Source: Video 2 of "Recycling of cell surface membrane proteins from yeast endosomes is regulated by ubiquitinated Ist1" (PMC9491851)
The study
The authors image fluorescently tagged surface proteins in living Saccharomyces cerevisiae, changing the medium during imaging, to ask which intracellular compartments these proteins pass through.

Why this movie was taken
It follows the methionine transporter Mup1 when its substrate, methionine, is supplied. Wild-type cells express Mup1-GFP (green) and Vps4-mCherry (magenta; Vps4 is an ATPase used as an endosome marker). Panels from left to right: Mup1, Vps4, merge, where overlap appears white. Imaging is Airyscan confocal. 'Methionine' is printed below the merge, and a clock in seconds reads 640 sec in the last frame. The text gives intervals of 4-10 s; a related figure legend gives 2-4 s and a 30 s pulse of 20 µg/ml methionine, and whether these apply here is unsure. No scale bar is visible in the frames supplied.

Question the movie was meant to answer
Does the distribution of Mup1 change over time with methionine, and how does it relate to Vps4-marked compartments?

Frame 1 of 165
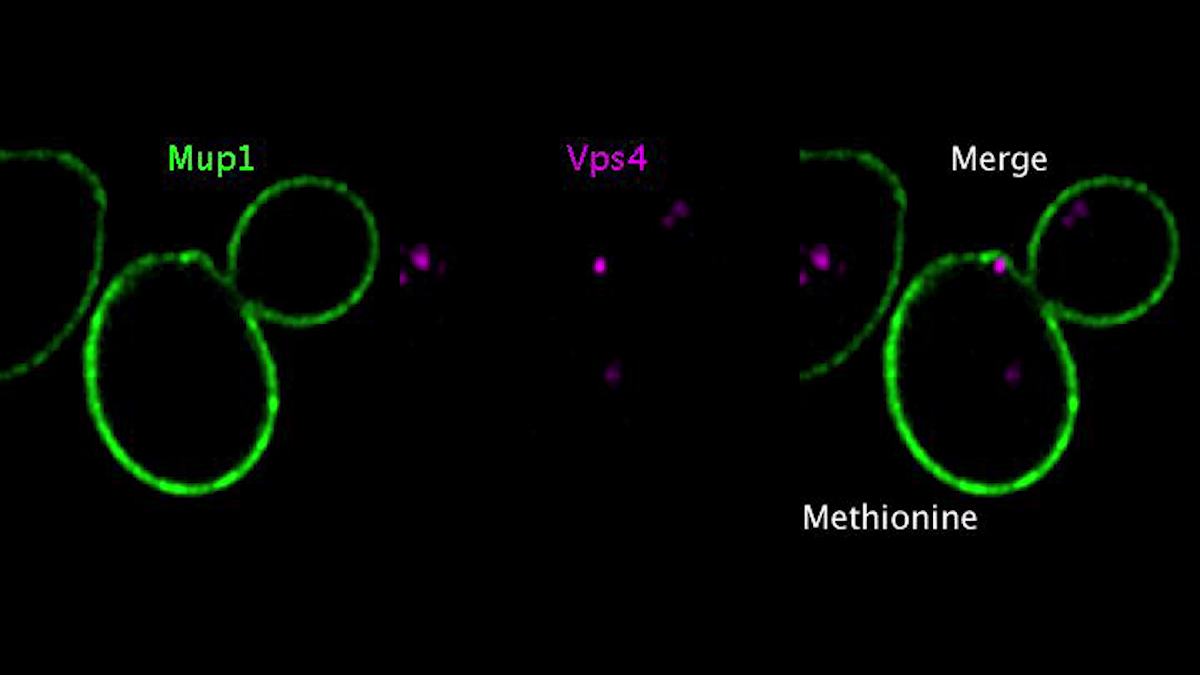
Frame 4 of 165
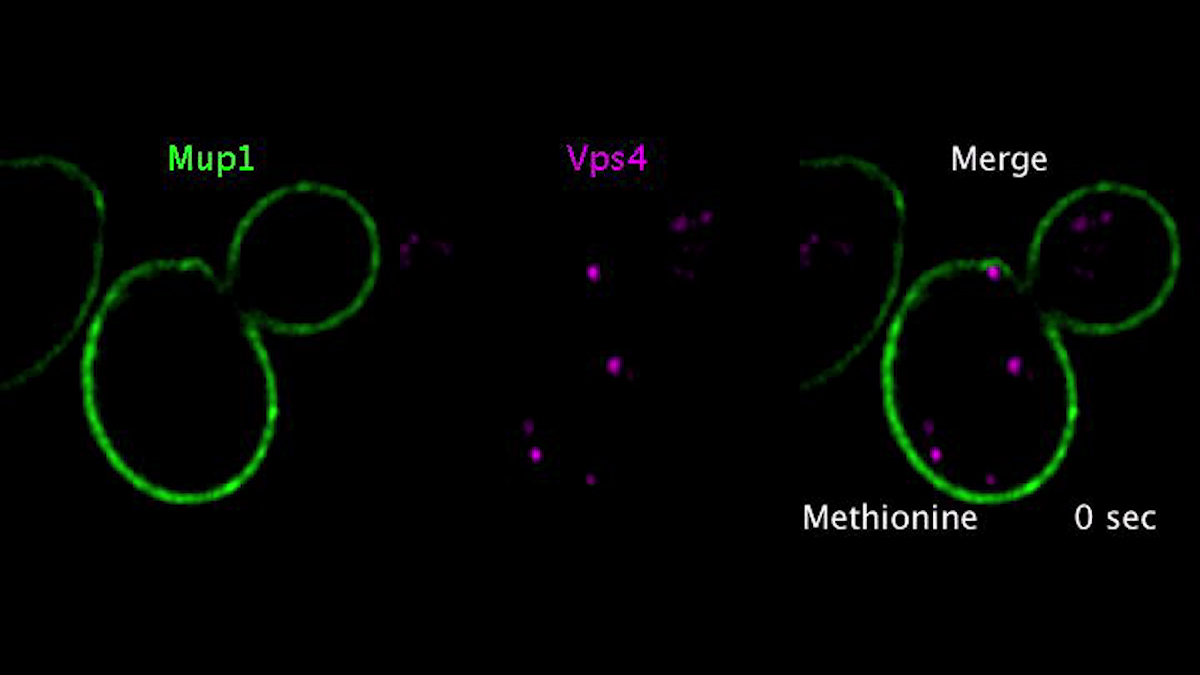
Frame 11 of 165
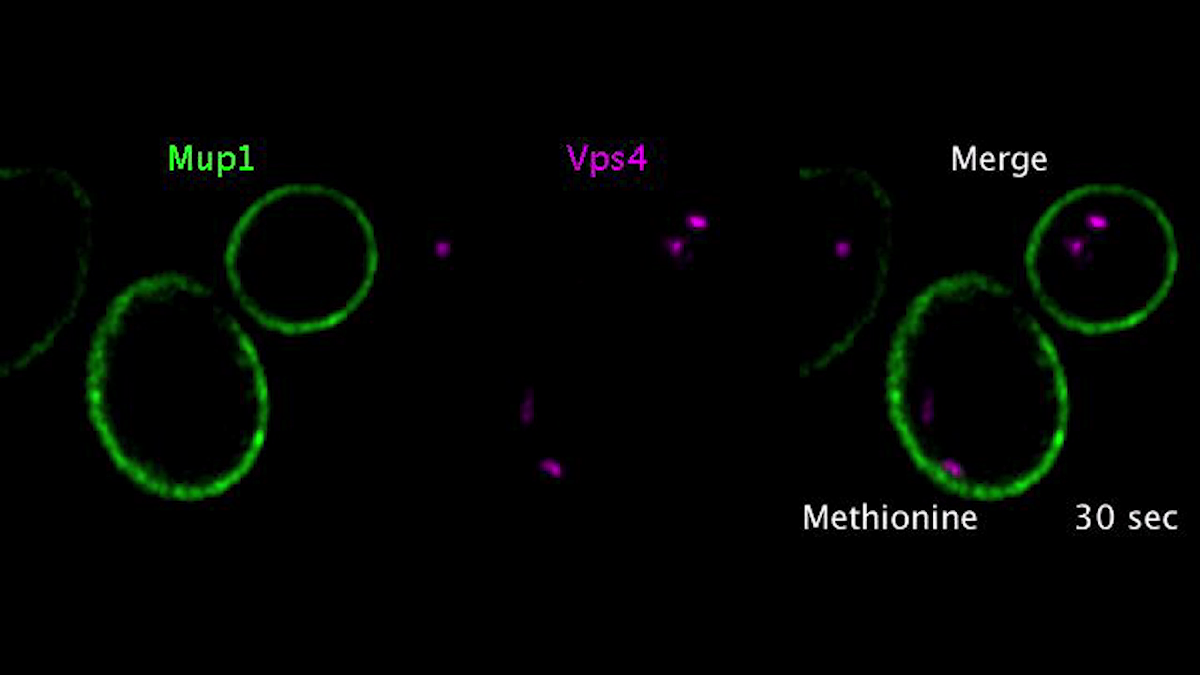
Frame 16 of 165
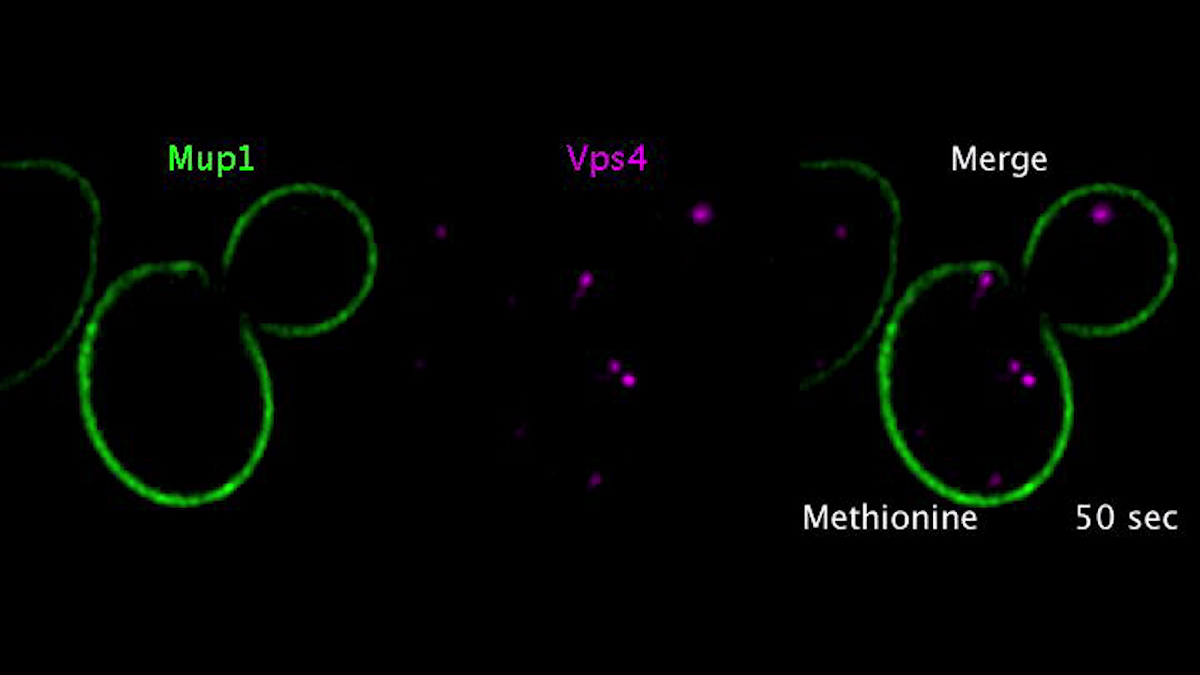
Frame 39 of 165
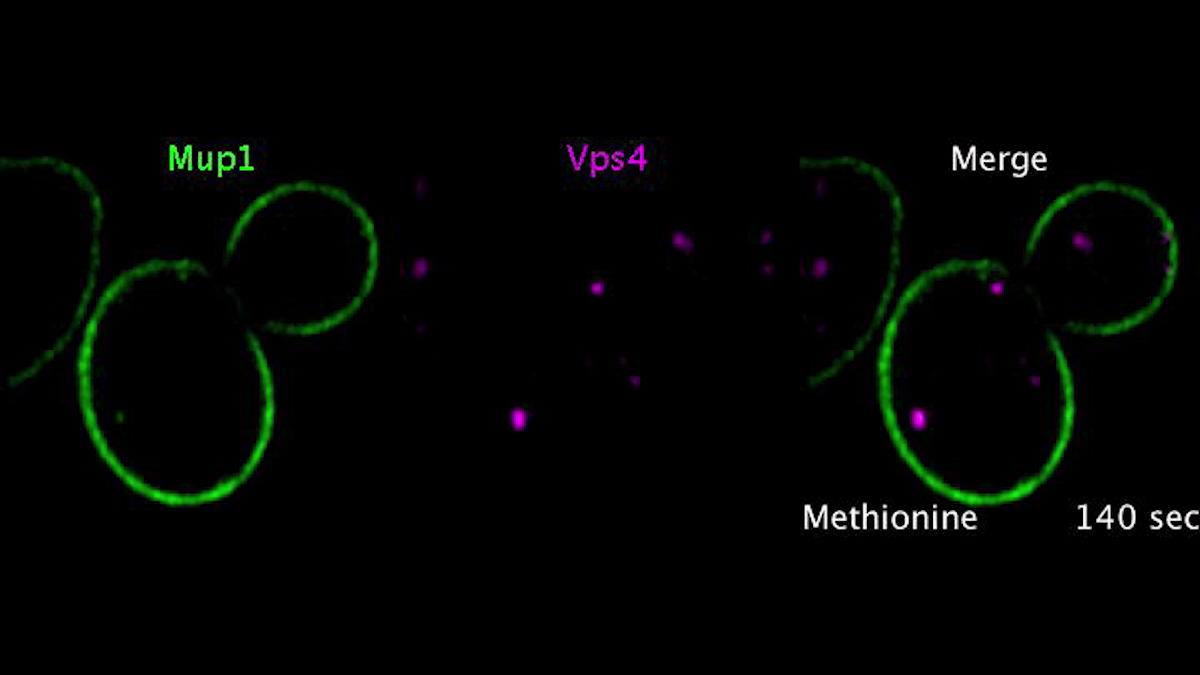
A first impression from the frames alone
A bright Vps4 punctum at the neck stays free of clear Mup1 while other Vps4 puncta load. Seen: a Vps4 punctum is present near the neck in most images from the start to about 390 s, shifting slowly deeper after about 140 s. It carries no clear Mup1, although several dimmer Vps4 puncta do by 230-320 s. Inference: endosomes may differ in access to endocytic cargo. Alternatively this is not a cargo endosome: ESCRT-III and Vps4 also act away from endosomes, for example at the nuclear envelope, and a role near the division site is conceivable. It fades from reliable view as Mup1 membrane gathers across the neck. Identity between images is assumed from location.

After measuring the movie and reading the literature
One still endosome-like spot seems late for cargo
In one dividing yeast cell, one nearly stationary spot of the endosome protein Vps4 near the bud neck showed almost no internalised methionine transporter up to about 6.5 minutes, while about four other Vps4 spots picked it up; why is untested, and chance delay of one endosome is enough.

What cannot be tested comes first: these files hold no endosome, vacuole, nuclear or division-site marker, and only one movie samples cargo entry into Vps4 spots every 10 s. The claim rests on one spot in one cell.

Methionine makes yeast internalise the transporter Mup1, which gathers in compartments marked by Vps4. One Vps4 spot near the bud neck seemed to miss out. It is real. It lies under the mother membrane from the first image, is interrupted by a refocus at 140-170 s, and is then followed in 20 detections to 370 s, with a last sighting at 390 s. It hardly moves: 3.2 px per step.

From 230 to 400 s, 1 of 16 neck detections carries Mup1, against 14 of 35 for other mother spots; among equally bright spots it is 1 of 9 against 8 of 10. The contrast survives other thresholds and radii, and random positions score 1.3%. Yet these are repeats of one object against about four. Before 230 s there is too little internal cargo to judge. Green is clipped to black, and brief green lies within 6 px at 200 and 330 s.

The simplest reading is that one ordinary, static endosome was late. The source paper describes static and mobile Vps4 endosomes. Earlier work with the same cargo saw partial overlap at 5 min and cargo reaching static perivacuolar Vps4 objects at 5-10 min; the neck spot is followed to 6.5 min. Evidence against the simple version also exists: fairly static spots at the lower-left of the mother and the top of the bud hold Mup1 by 270-290 s. So stillness alone does not explain the delay, and chance variation is needed too. At 430 s a loaded spot appears about 9 px from an empty one seen at 420 s; whether this is the same object filling is unknown.

A rule about the neck finds no support. In the other Mup1-Vps4 movie, sampled every 2 min, no spot persists there, and near-neck spots carry Mup1 at 10 and 26 min. In Fig 3A another cell's bright Vps4 spot, away from the neck, appears to overlap Mup1. Figs 1 and 3 report overlap by cell, not by spot. A nuclear-envelope or division-site role is possible but unsupported; visible yeast Vps4 puncta depend on early ESCRTs.

Verdict: the observation holds for one spot in one cell, its cause is untested, and the ordinary reading suffices. Next: time first cargo entry per Vps4 spot in 3D across many budded cells.

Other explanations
1. Different Vps4 structures visiting one place: 0.17. For: 10 s sampling, a refocus and 11-16 px steps at 140-170 s, 3-45 s ESCRT-III assembly lifetimes. Against: small steps across 20 detections.
2. Display or focus effect hiding weak cargo: 0.15. For: clipped green, one section, brief green nearby at 200 and 330 s. Against: equally bright spots in the same images show Mup1; registration 0 px.
3. Nuclear-envelope or other non-endosomal Vps4 site: 0.06. For: a nucleus can sit near the neck in budded cells (established). Against: early-ESCRT deletions leave only diffuse Vps4, which argues that puncta are endosomal in general. No marker here.
4. Division-site role: 0.02. Against: the spot lies inside the mother and moves away from the neck; no division marker.
5. A neck-associated endosome with restricted cargo access: 0.05. Against: V4 near-neck spots carry Mup1.
Wrong marker: rejected; the frames are labelled Vps4 and the V3 file Sec7.

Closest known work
Nearest: PMC5665648 (opened by passage): same cargo and marker, partial overlap at 5 min, cargo reaching static perivacuolar Vps4 objects at 5-10 min. New here: only that one static spot beside the neck in one cell was empty while a few others loaded.
PMC9491851 (source, opened by passage): static and mobile Vps4 endosomes receive Mup1; no per-spot loading times found.
PMC7338053 (opened by passage): prevacuolar endosomes are stable; about delivery to the vacuole.
PMC8627559 (opened by passage): organelle inheritance; no endosome timing found.
PMC7465790 (opened by passage): Vps8-marked prevacuolar endosome; no neck case found.

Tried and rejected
Detections as independent samples: rejected, one object. Exclusion before 230 s: rejected, too little internal Mup1 and the spot lies against the membrane until 140 s. 'Static endosomes all load late': weakened, since static lower-left and bud-top spots load by 270-290 s. A neck rule: not supported by V4. My first V4 measurement used a region inside the lower cell, not the neck, and was replaced by a check. Misregistration: none. Bud-edge static spot as control: rejected, on Mup1-bright membrane. Exclusion after 390 s: track ambiguous.

